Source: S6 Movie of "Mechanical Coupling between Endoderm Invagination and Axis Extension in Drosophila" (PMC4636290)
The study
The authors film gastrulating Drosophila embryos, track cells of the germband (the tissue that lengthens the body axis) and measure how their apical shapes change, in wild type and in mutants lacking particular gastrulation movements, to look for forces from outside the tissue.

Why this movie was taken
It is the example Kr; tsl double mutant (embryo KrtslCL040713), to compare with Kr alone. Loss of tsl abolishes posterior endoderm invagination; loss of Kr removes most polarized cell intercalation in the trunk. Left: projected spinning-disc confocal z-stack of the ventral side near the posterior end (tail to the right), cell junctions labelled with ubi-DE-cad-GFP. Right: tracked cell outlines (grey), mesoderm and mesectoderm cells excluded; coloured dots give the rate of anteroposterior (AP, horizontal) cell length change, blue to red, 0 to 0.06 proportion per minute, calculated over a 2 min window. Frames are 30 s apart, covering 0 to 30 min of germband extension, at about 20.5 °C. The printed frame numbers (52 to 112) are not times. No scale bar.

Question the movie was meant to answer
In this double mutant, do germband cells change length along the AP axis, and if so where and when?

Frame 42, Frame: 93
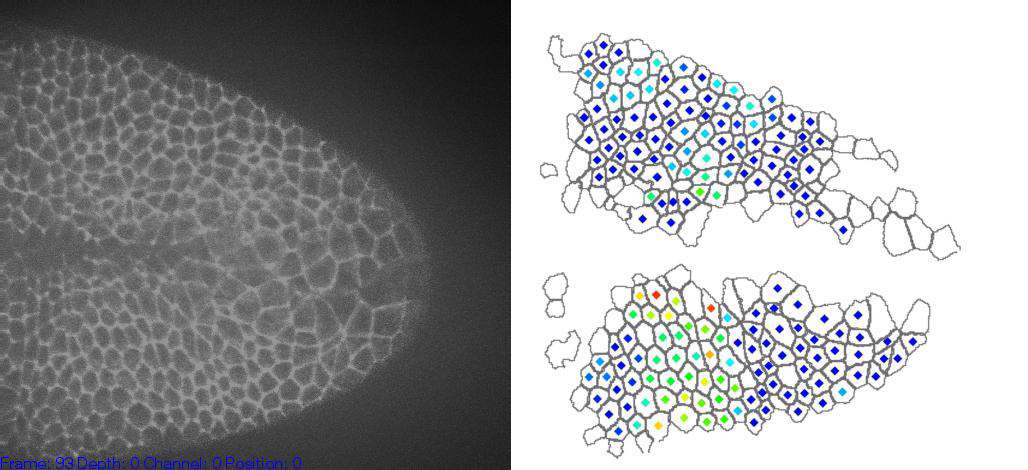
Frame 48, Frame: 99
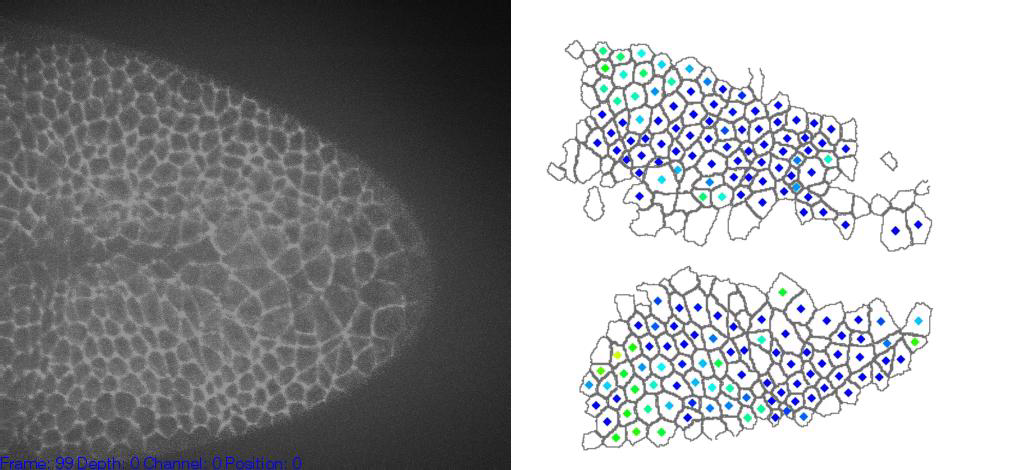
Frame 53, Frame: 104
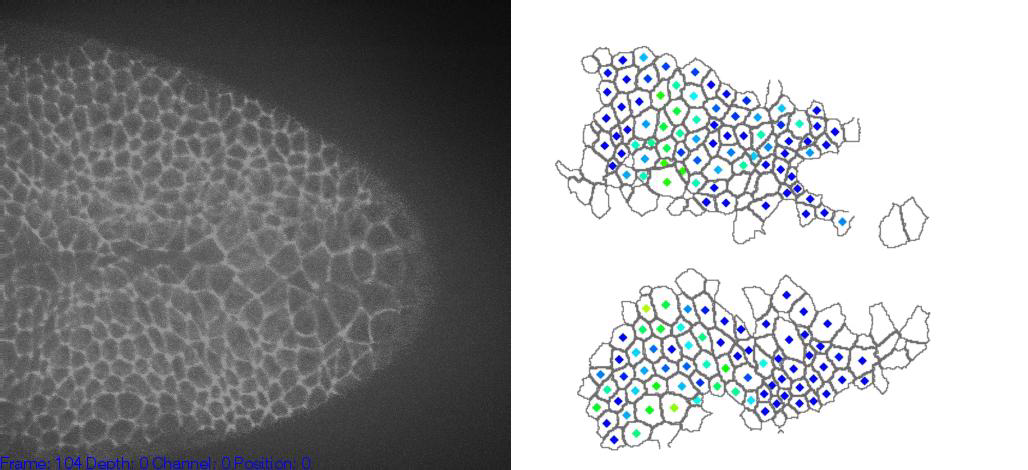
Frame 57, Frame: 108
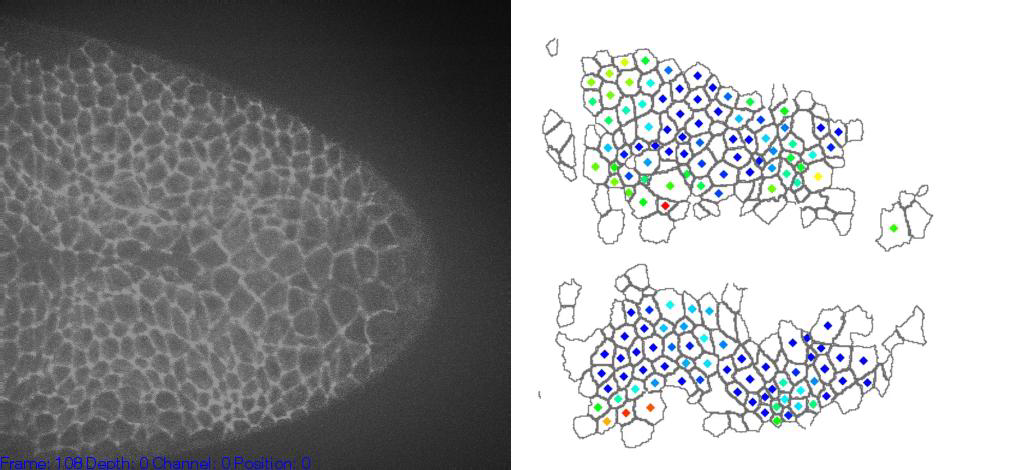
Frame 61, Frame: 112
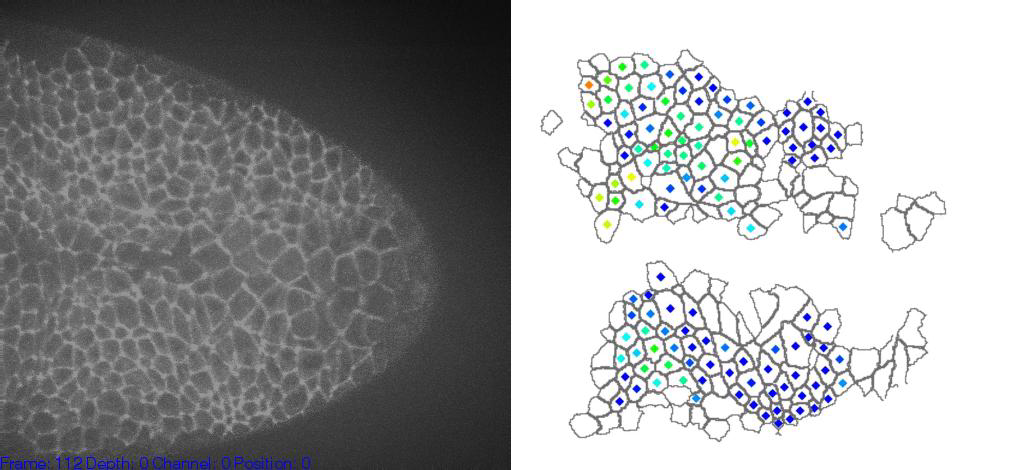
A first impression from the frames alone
Knots of tiny, shrinking apices form on both flanks and may be an incipient ectopic fold or apical-constriction site. From about 20 min, small crowded outlines on the opposite flank condense into a tight knot (clearest in frames 52-61). A smaller clump of tiny cells lies at a similar AP level on the better-tracked flank. The notes treat the crowding as passive or uncertain and do not consider paired sites. With the posterior endoderm failing to invaginate, an extending sheet could buckle against the static tail, or a residual contractile domain could constrict there. If constriction leads, the knots could be the force source for the late anterior-central stretch. Fold formation is inference: only apices are seen.

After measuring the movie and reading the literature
A patch of embryo skin cells shrinks locally
In one flank of one fly embryo that cannot tuck in its hind gut, six of nine tracked neighbouring surface cells lost at least 40 percent of their visible area within about ten minutes without dividing, for an unknown reason, and no fold was seen.

The tests that would decide this claim (depth reslices, myosin, other Kr; tsl embryos) cannot be run here: the movie is a projection of one embryo. What follows separates what is seen from what is not known.

Seen: on the lower flank, 6 of 9 tracked cells within 25 pixels of the knot centre fell below 0.6 of their earlier apical area. The shrinkage is visible in raw cadherin images, begins near frame 36 (about 18 min) and levels off around frames 54-58. No knot cells came from a shared parent, and no track shows a segmentation jump. AP and DV lengths shorten alike. Shrinkage fades over 40-60 pixels.

Seen, and against the first reader: the upper flank has a diffuse strip of shrunken cells at the same AP level but nearer the midline, not a matching knot. Shrinkage is common in this embryo, 41 of 189 undivided cells, and only 6 of these are in the knot. A clustering test is borderline, p = 0.053. No fold, gap or lost cell appears by frame 61; a shallow dip cannot be excluded. The knot does not clearly precede anterior stretch: both begin near frames 34-36, and stretch falls while the knot still shrinks.

Cause: untested. I first favoured passive crowding by swelling, probably dividing, cells, a published mechanism (PMC12527948). I tested its prediction. On the upper flank, shrinkage does go with nearby swelling (rho -0.37, n = 104). On the lower flank it does not (rho 0.02, n = 80), and all nine knot cells have less swollen area nearby than the lower-flank median. Most swelling also comes after knot onset. I therefore lower crowding to about 35% and put local active constriction or early ingression slightly ahead at about 40%, without myosin evidence. A buckle is about 10%: both axes shorten alike, whereas the fog movie shows obvious clefts.

Shrunken cells are fewer in the Kr (12 of 154) and wild-type (8 of 124) movies, and neither has as compact a lateral knot, but this is one embryo each, with less complete tracking.

The source paper does not report the knot in the passages read. Fig 5 and S5 Fig, the figures for this experiment, clip shrinkage and do not resolve DV position in their area maps. What remains new is a local shrinking patch in one flank of one embryo. The fold and force-source readings are not supported; constriction is possible but undecided.

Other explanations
1. Passive crowding by swelling, probably dividing, neighbours: about 35%. For: published mechanism (PMC12527948); rounded cells over 420 px2 on the lower flank rise from 2-3 (frames 28-36) to 8 (frames 50-52); on the upper flank more shrinkage goes with more nearby swelling (rho -0.37, n = 104, p = 0.0001, not corrected for spatial dependence). Against: on the lower flank, where the knot is, there is no correlation (rho 0.02, p = 0.88, n = 80) and knot exposure is below the median; most swelling comes after knot onset; adjacent anterior and posterior patches are not clearly compressed. That swollen cells are mitotic is inferred from shape.
2. Incipient buckle against the tail: about 10%. For: fog embryos fold when the tail does not move. Against: AP and DV shorten alike, no descent seen, Kr was added to prevent folding.
3. Projection, foreshortening or focal depth: about 10%. Against: several cells equally near the edge kept their size. For: max projection, no curvature correction in my areas.
4. Another passive cause, such as convergence or stretch of tissue next to it: about 5%. Recent division: excluded back to frame 28 for the knot.
5. Knot as force source for anterior stretch: not supported, order unresolved. Lower anterior stretch is 0.005 at frame 32, 0.010 at 34, 0.019 at 36, peaks 0.025-0.029 at 42-46, then 0.010-0.016, while the knot keeps shrinking to about frame 54-56.

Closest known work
PMC12527948 (opened, passages) is nearest: mitotic cells more than double their apical area and compress adjacent non-dividing cells, which fold first; with germband extension this gives ectopic folds in btd and eve mutants. Same: undivided cells shrink while others swell. Differs: there mainly head-trunk boundary, tested by stg mutants and cautery, true folds; here posterior ventrolateral germband, no fold, and the crowding correlation fails at the knot.
PMC12527943 (opened, passages): head-trunk collision and buckling; same physics, different place.
PMC4636290 (source, opened): fog ectopic folds, deep clefts seen early; none reported in Kr; tsl.
PMC5829512 (opened, passages): describes neuroblast delamination by pulsed apical constriction and loss of the apex; same shrinkage, but apices disappear, which was not seen here.
PMC5412560 could not be opened. PMC11081494 and PMC11165716 were seen only as search hits. Left as new: only the site and genotype, in one flank of one embryo.

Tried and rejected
My own first preference, passive crowding, lost ground: its specific prediction for the lower flank failed. The rough match between total swollen area and lost knot area is not evidence of cause, since most of those cells are 60-115 px away. Outline-panel artefact rejected: knot is in the raw image. Division rejected by tracking. The density scan of a check included segments outside the embryo and is not used. Panel registration was unstable. Edge indentation inconclusive. Apparent daughters beside the knot may be segmentation splits. Tracking is less complete in Kr and wild type, where more cells share a parent (68 and 74 against 51), so absence there is weaker evidence.

